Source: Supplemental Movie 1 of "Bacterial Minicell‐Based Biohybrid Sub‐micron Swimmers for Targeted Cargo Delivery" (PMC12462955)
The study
The authors use an Escherichia coli MG1655 strain lacking the minCDE operon, which positions the division septum at mid-cell. Aberrant division near the poles gives minicells: spherical, chromosome-free vesicles, typically about 400 nm across. The strain had been selected for spreading on soft agar and carries plasmids for a biotinylated surface protein and GFP. The minicells are to be loaded with drug and magnetic nanoparticles.

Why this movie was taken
It compares the culture before isolation with minicell suspensions after isolation. Methods used in the study are differential centrifugation; ceftriaxone (an antibiotic acting on dividing parental cells) plus centrifugation; and ceftriaxone, centrifugation and filtration. Samples are in a microchannel under a 100x oil objective; the images are greyscale transmitted light, with no fluorescence marker. Single-panel clips appear one after another, titled by condition; the first is 'Before isolation', the last 'Antibiotic + centrifugation + filtration'. Clips seen are marked 1x; no clock is visible. Scale bar 5 µm.

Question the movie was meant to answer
What kinds of objects are present in each preparation, and how, if at all, do they move?

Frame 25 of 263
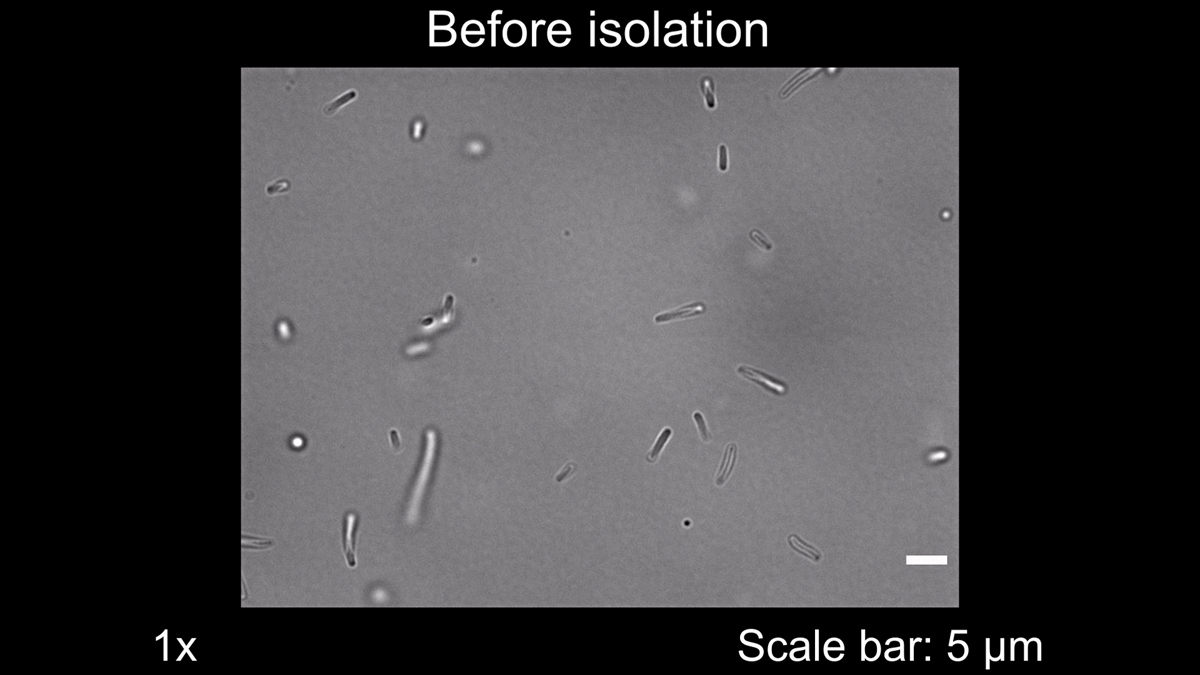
This culture is a mixed population in which ΔminCDE parent cells continually produce minicells. In wild-type E. coli, MinC and MinD oscillate from pole to pole, with MinE driving the oscillation, and so block FtsZ ring assembly at the poles. Without them, a ring can form near a pole and pinch off a small sphere that has ribosomes, proteins and plasmids but no chromosome. Each polar division uses up a division that would have split the parent at mid-cell, so parents vary in length.

The frame fits this: most objects are rods, from about 2 µm to a slightly curved filament of roughly 11 µm, probably a cell that has missed mid-cell divisions. A few small round bodies lie free among them and are candidate minicells, though a rod standing on end or debris could look similar, and blur enlarges those out of focus. The rods point in many directions and lie at different depths, some tilted, so the cells are suspended rather than all settled on one surface.

Selection on soft agar favours flagellar swimming, but flagella are not resolved and one frame cannot show motion. The next frames can test whether parents and small spheres swim or only jiggle by Brownian motion, and later clips which objects survive each purification.

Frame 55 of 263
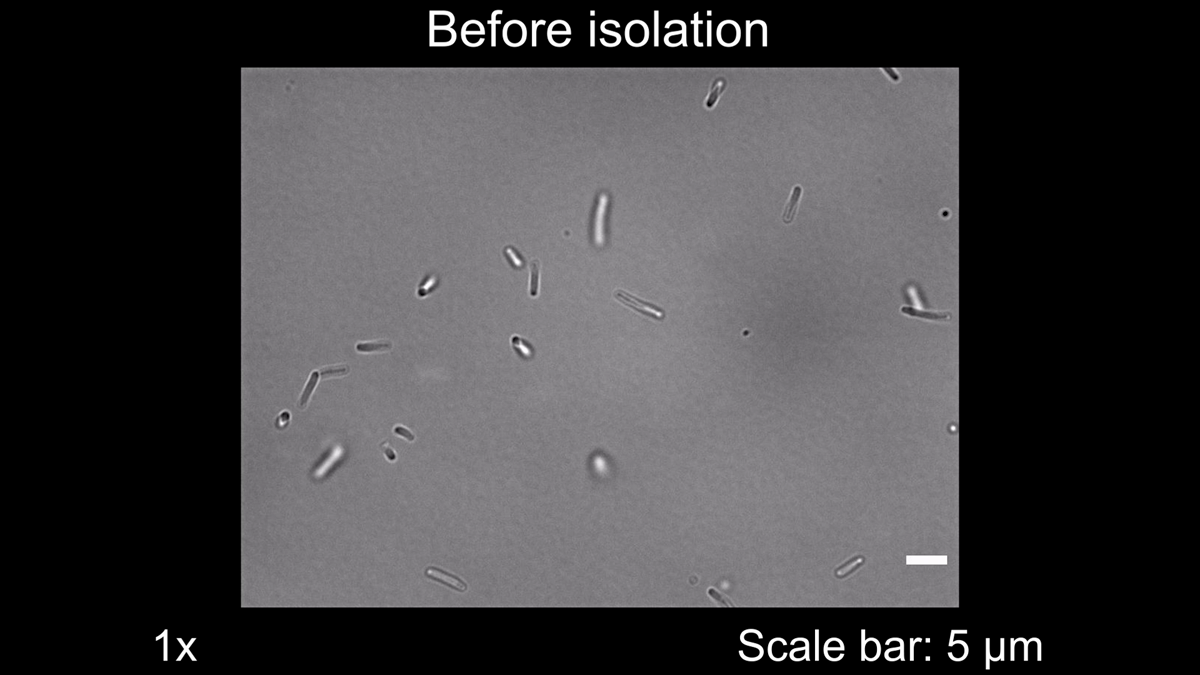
The parent cells are swimming, and probably not just being carried by flow or jiggling. One rod travels about 30 µm nearly along its long axis, while another passes it in roughly the opposite direction, covering about 18 µm; shared flow could not easily do both. The filament also advances roughly along its axis and leaves the field, so its length has not stopped it moving. The likely engine is proton-driven motors turning a bundle of helical flagella, as known in E. coli, though the flagella remain unresolved. Rods blur and sharpen as they change depth, and the turnover reflects cells entering and leaving, with no division seen.

At least one minicell-sized sphere swims too. It stays round while it covers about 16 µm, slows for some ten frames as it drops out of focus, then runs about 19 µm more; a tumble or a turn in depth could explain the pause. A second small sphere moves steadily for about 10 µm to the field edge. Not every round body is a minicell, however: the largest turns into a short rod as it tilts, so it was a parent seen end-on. Another sphere near the field edge hardly moves and may be stuck.

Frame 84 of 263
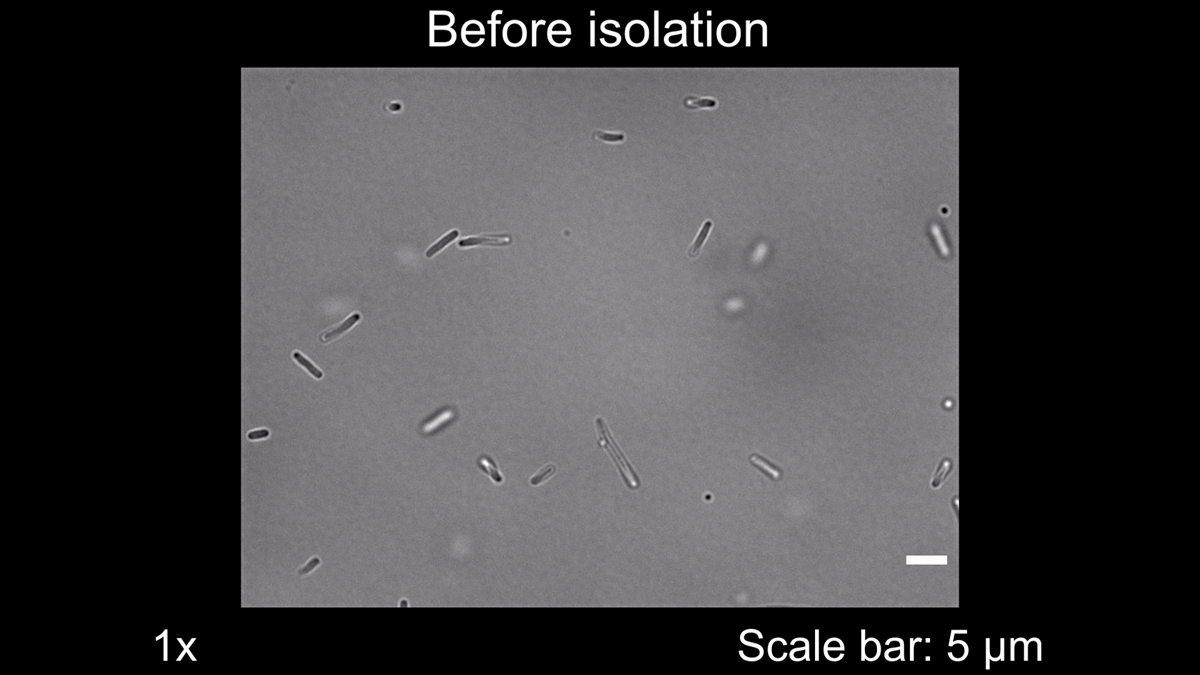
The culture is still swimming, and small spheres clearly swim with it. The sphere seen running earlier moves about 11 µm further in a steady direction as it defocuses, while another enters at the field edge and covers about 20 µm nearly the opposite way. Shared flow or Brownian jiggling would hardly produce both. A minicell probably inherits flagella and an energised membrane from the parent pole, and needs no chromosome to turn existing motors. Other small bodies behave differently: one by the field edge stays put, and its neighbour drifts only about 3 µm.

A filament of 9–10 µm enters and swims nearly along its axis, and catches up with the second sphere from behind. The sphere is free ahead of it, slows, is met by the leading end, and then lies alongside while the filament slides past. The spot beside the filament is therefore this free sphere, and not a minicell budding from its pole. A long rod travels about 20 µm, then stalls and turns as it meets another rod; either the collision or a tumble could explain that. No division is seen.

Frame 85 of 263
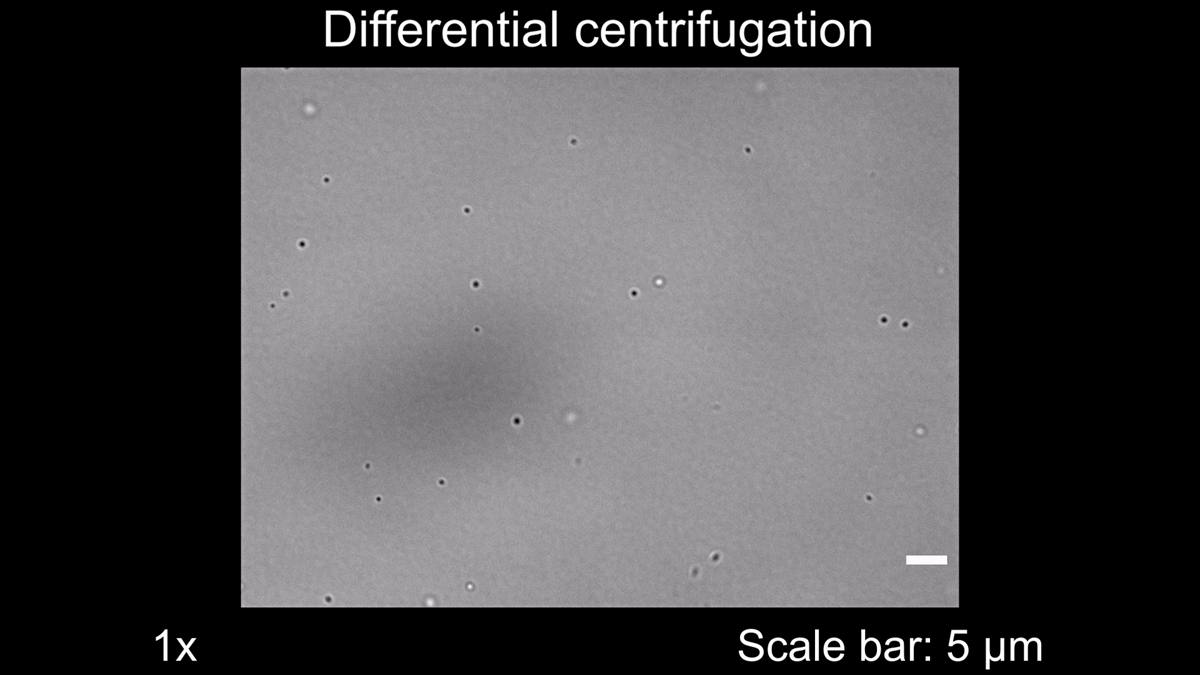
This is a different sample, so the parent rods have not turned into spheres; centrifugation has sorted the population. Stokes sedimentation speed rises steeply with size, so rods and filaments pellet in gentle spins while minicells stay largely in the supernatant, to be collected by a harder spin. The field fits that: no clear long rod or filament remains, and roughly 25 small round bodies lie scattered at several depths, against a handful before. They are probably minicells, now enriched, though diffraction makes them look larger than their typical 400 nm and vesicles or debris could look alike.

Two neighbouring bodies near the lower edge look slightly elongated and could be short parent cells, touching minicells or motion blur. One field also cannot exclude rare rods, which matter because a surviving parent can divide and regrow. Whether these spheres kept their flagella and energised membranes through the spins awaits the next frames.

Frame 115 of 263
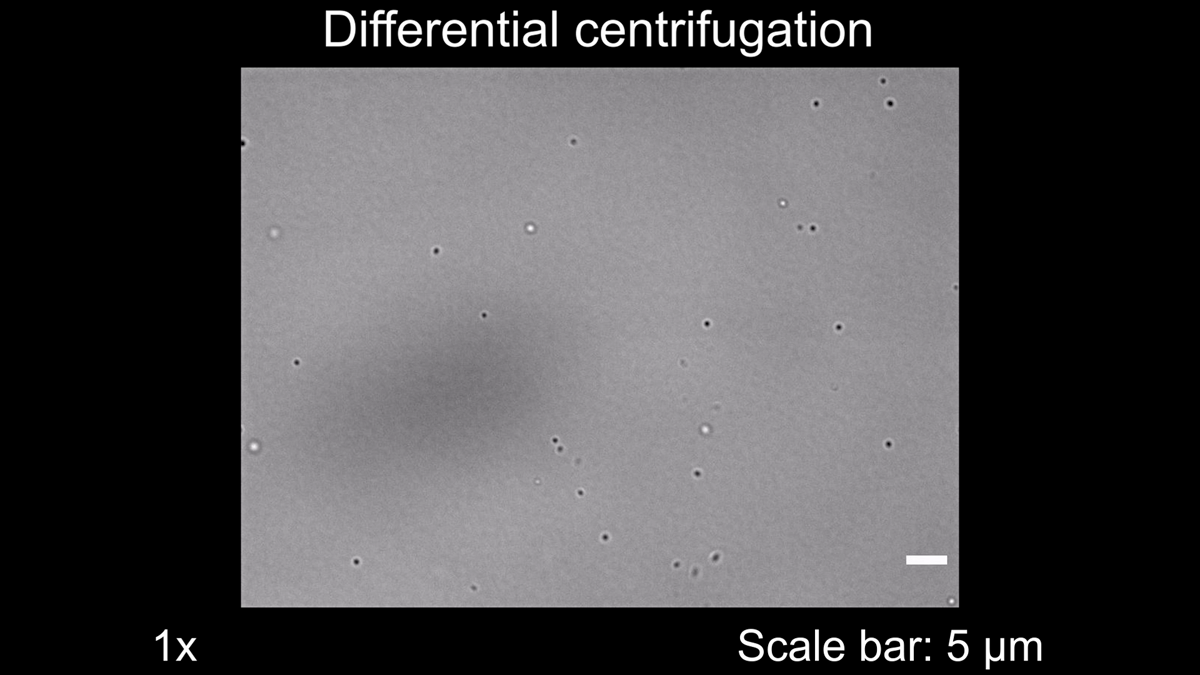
Many of the spheres left after centrifugation swim, so flagella, motors and proton motive force appear to survive the spins in much of the minicell population. One sharp sphere can be followed for about 30 µm along a smoothly bending path, while an out-of-focus one covers 40 µm or more, mostly at right angles to it, and another heads nearly the opposite way. A single shared flow could not carry them in such different directions, and Brownian motion would not give such persistent tracks. The bending is not random: of 25 swimmers tracked here, 20 curve the same way round. *E. coli* does this near a solid wall, where the counter-rotating body and flagella feel sideways drag (PMC4438609), so many of these minicells are probably swimming close to one glass surface.

By contrast, one sphere wanders within about 2 µm, as expected for a non-motile or loosely tethered minicell. The two elongated bodies noted earlier keep their position and shape, so motion blur is ruled out; they may be stuck cells or debris. No free-swimming rod appears, and spheres passing close together give no evidence of division.

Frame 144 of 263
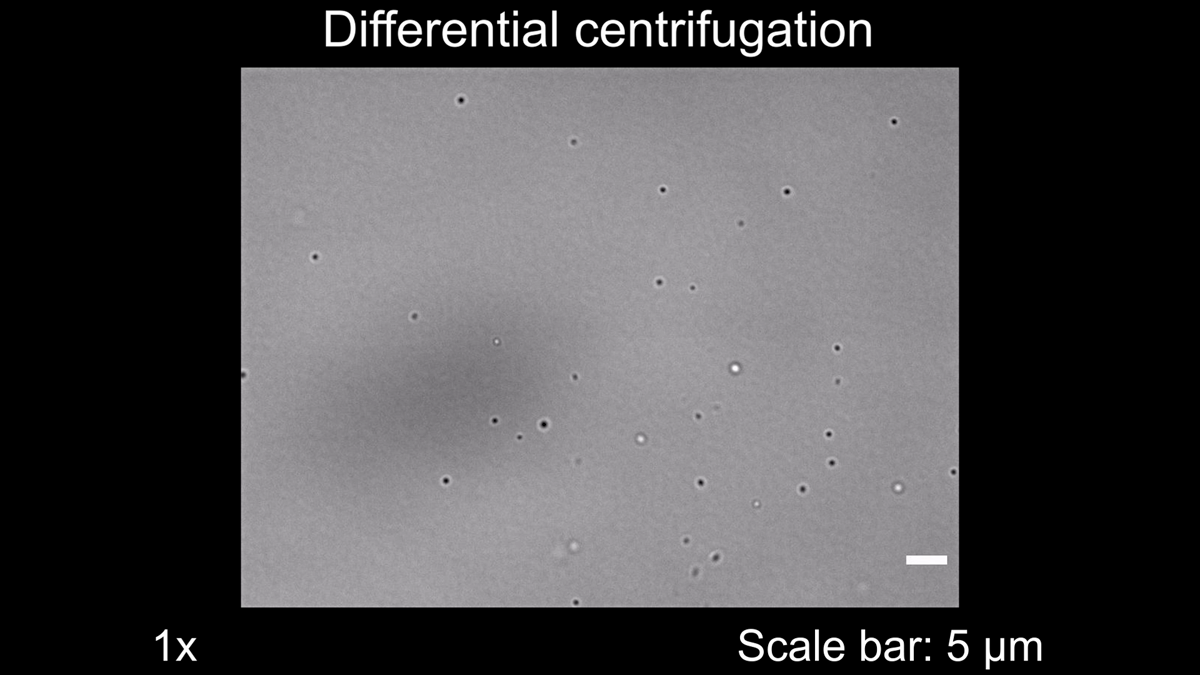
Minicells in the centrifuged suspension keep swimming, holding persistent, gently curved paths that are long for bodies this small. One sphere advances steadily for about 20 µm, several others cover 35–45 µm in the same interval, and headings differ widely, which again argues against shared flow. A bare 400 nm sphere should lose its heading to rotational Brownian motion within a fraction of a second, so such persistence suggests that trailing flagella, several micrometres long in *E. coli*, steady the body as well as push it. The flagella themselves remain unseen. Most of the paths that clearly bend again do so in the shared sense, which supports swimming near a wall.

A slower sphere acts as an internal comparison. It wanders only 3–4 µm and turns from dark to bright-centred as it changes depth, as expected for diffusion without working motors. Such wanderers are rare in this field, and most moving bodies that can be tracked swim. The elongated pair and a small round body stay fixed, probably adherent or debris. The population is thus mixed in motility, still with no swimming rod or division seen.

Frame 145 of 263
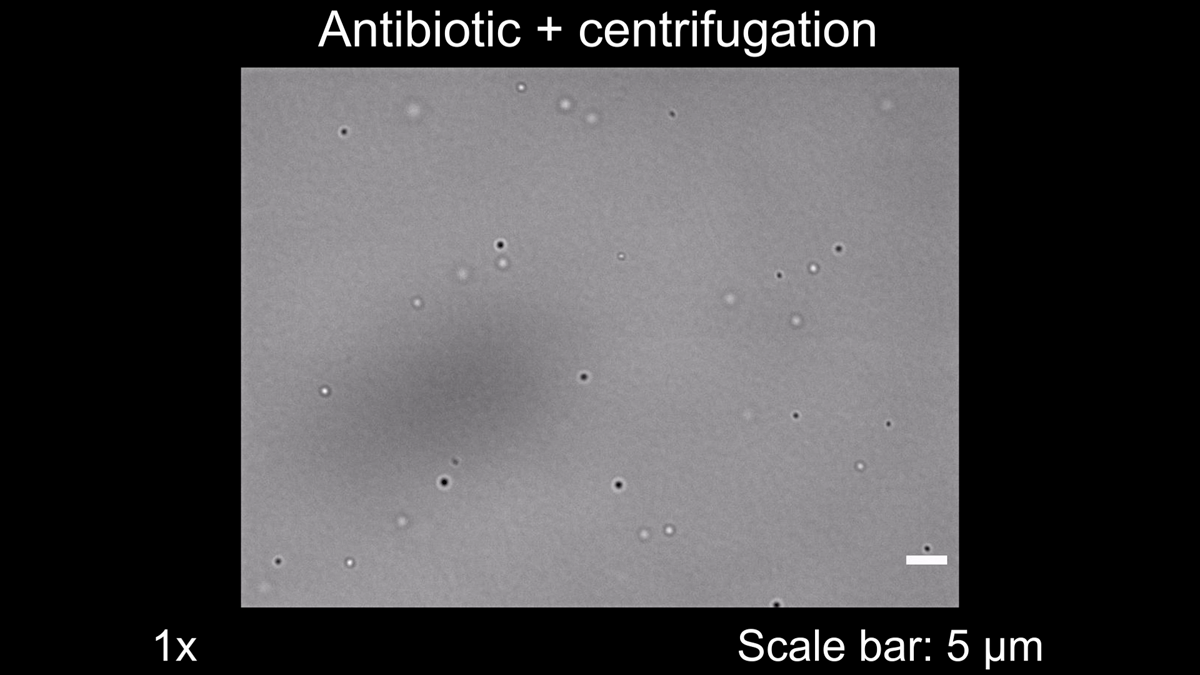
This is another preparation, in which parent cells were exposed to ceftriaxone as well as spun. In *E. coli*, ceftriaxone acts mainly on PBP3 (FtsI), the transpeptidase that builds septal peptidoglycan. Growing parents therefore elongate without dividing and eventually lyse, while any surviving filaments pellet more readily. Minicells have no chromosome and do not grow or divide, so they should be largely spared, and motors already built need no wall synthesis to turn.

The field fits that selection: roughly 30 small round bodies, probably minicells, lie at several depths, with no clear rod or filament. A couple of small dark bodies look slightly elongated, but they are too small to identify as parents. The centrifuged sample also lacked obvious rods, so this single field does not show that the antibiotic improved purity. Lysis could also add membrane vesicles or rounded remnants that resemble minicells. Whether these spheres still swim needs later frames.

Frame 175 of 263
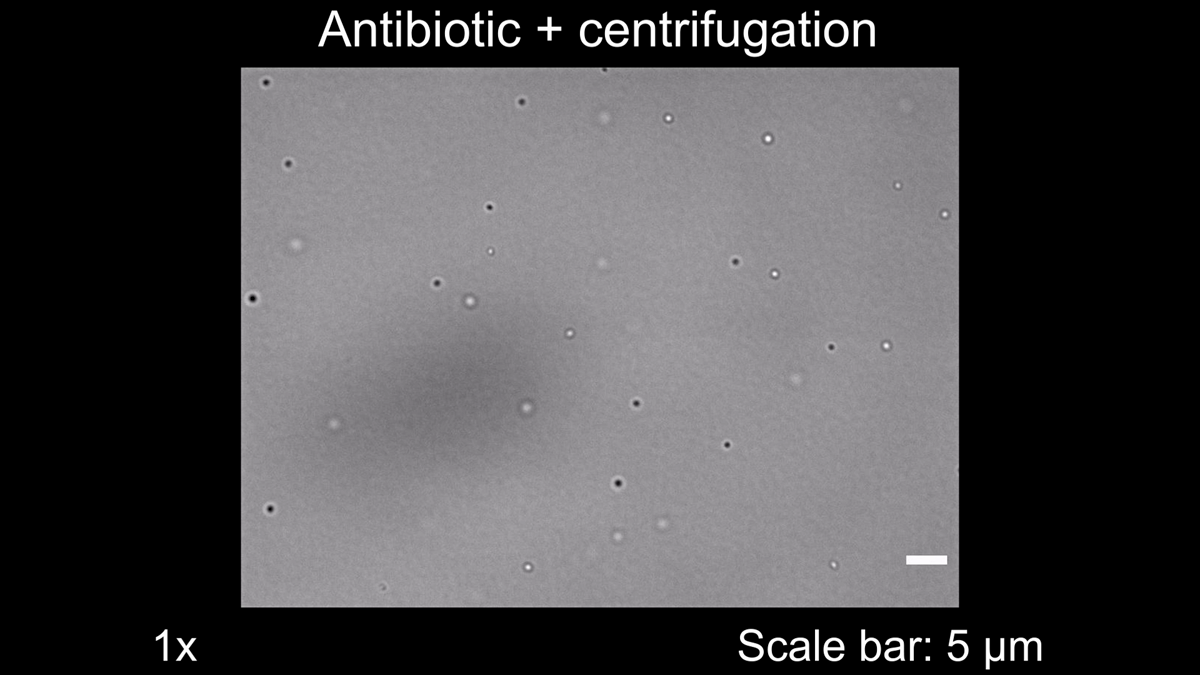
Many bodies left after ceftriaxone and centrifugation swim, so these steps spare working motors in part of the population. One dark sphere crosses about 22 µm in one direction in the first half, while another covers about 13 µm at right angles to it. Later, one advances about 21 µm while a bright-centred sphere moves nearly perpendicular to it. No shared flow fits these headings, and Brownian motion would not give such sustained tracks.

This bears on the lysis worry. Leaky remnants cannot hold a proton gradient, so the swimmers are probably intact minicells, their motors run by inherited metabolism that a septal-wall inhibitor does not directly target. Non-swimmers are much commoner than in the centrifuged field: roughly a dozen bodies, many defocused, wander only 2–5 µm, as diffusion would give, and one dark body stays fixed, probably adherent. They could be minicells without flagella, de-energised ones, or vesicles from lysed parents; one field per preparation, at one depth, cannot show that the antibiotic caused the difference.

No clear rod or filament enters. Briefly paired spheres look like neighbours passing, not division. Parent viability cannot be judged here.

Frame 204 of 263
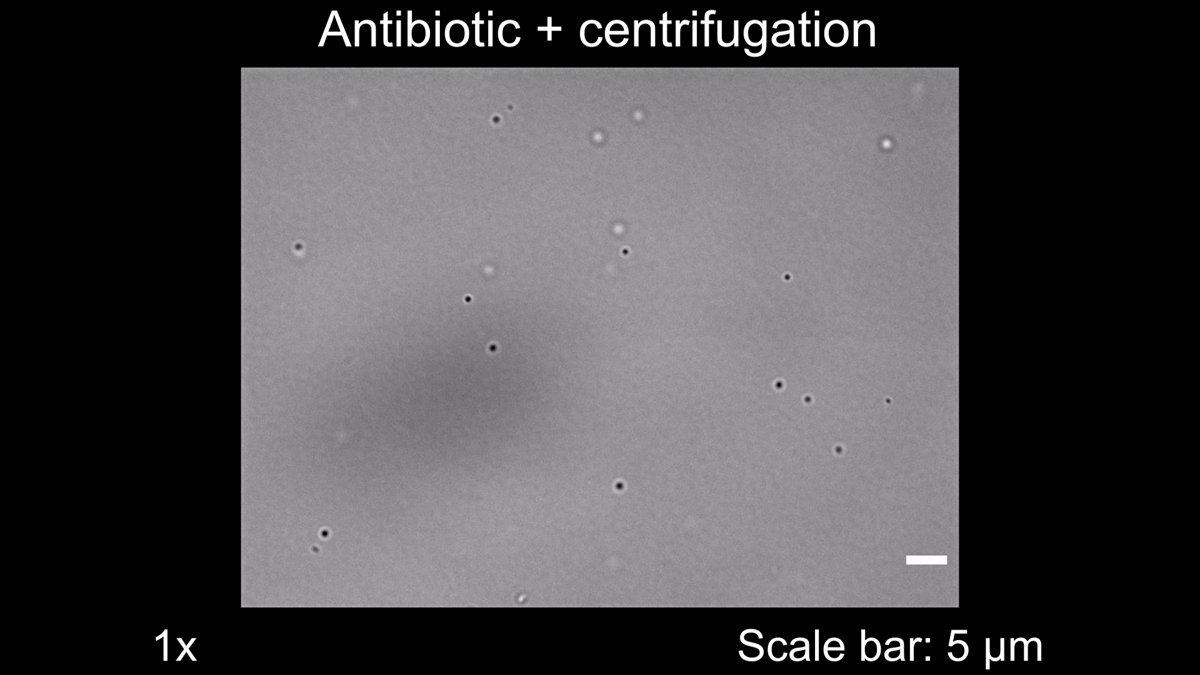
Minicells in this suspension keep swimming, at clearly different speeds. One dark sphere covers about 33 µm along a smooth arc, at a fairly steady pace and without an obvious reversal. Another goes nearly twice as fast at first and turns through roughly a right angle within about 30 µm. Unequal flagellar inheritance or proton motive force could explain this spread.

These two paths bend in the same sense, the one that prevailed in the centrifuged sample, as drag from a nearby wall would give. The other swimmers here do not share it clearly: several run nearly straight and a few bend the other way. Perhaps fewer of them lie close to the same surface.

One body stays fixed and keeps its contrast, so the focus has held and the turnover mainly reflects minicells changing depth or leaving. About a dozen others, mostly defocused, drift only a few micrometres, consistent with diffusion. The close pair near the lower edge forms when two swimmers converge, not by division. No clear rod or filament appears.

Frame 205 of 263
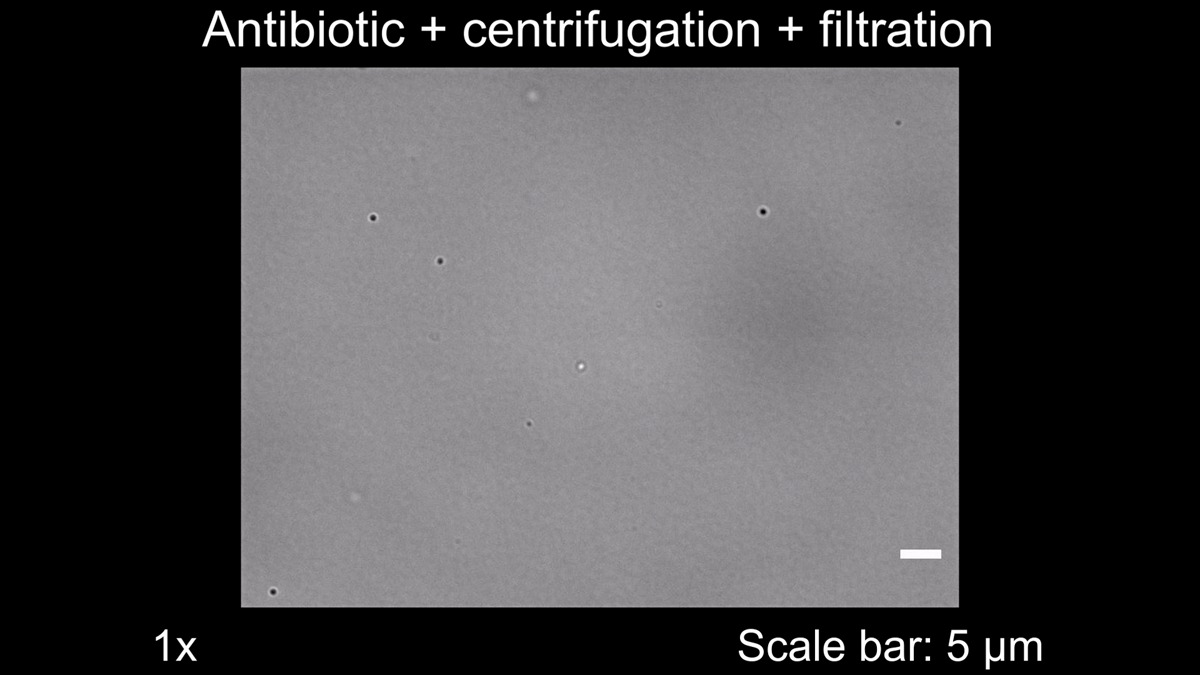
This is the third purified preparation, so its fewer spheres are not a loss from the previous sample. Filtration adds a selection by width. Centrifugation sorts mainly by sedimentation, whereas pores narrower than an *E. coli* rod should hold back rods and filaments alike, since filaments grow longer but not much wider. Typical minicells of about 400 nm could pass, while larger ones might be retained.

The field fits that: about a dozen small round bodies, probably minicells, lie at several depths, with no rod, filament or clearly elongated body, against nearly 30 in the last field, faint ones included. Retention on the filter could explain the lower number, but so could dilution or field choice. The earlier purified fields already lacked obvious rods, so this one cannot show a gain in purity, and small vesicles from lysed parents could pass too.

Filtration could also shear off flagellar filaments, leaving a minicell energised but unable to swim. Later frames can test that.

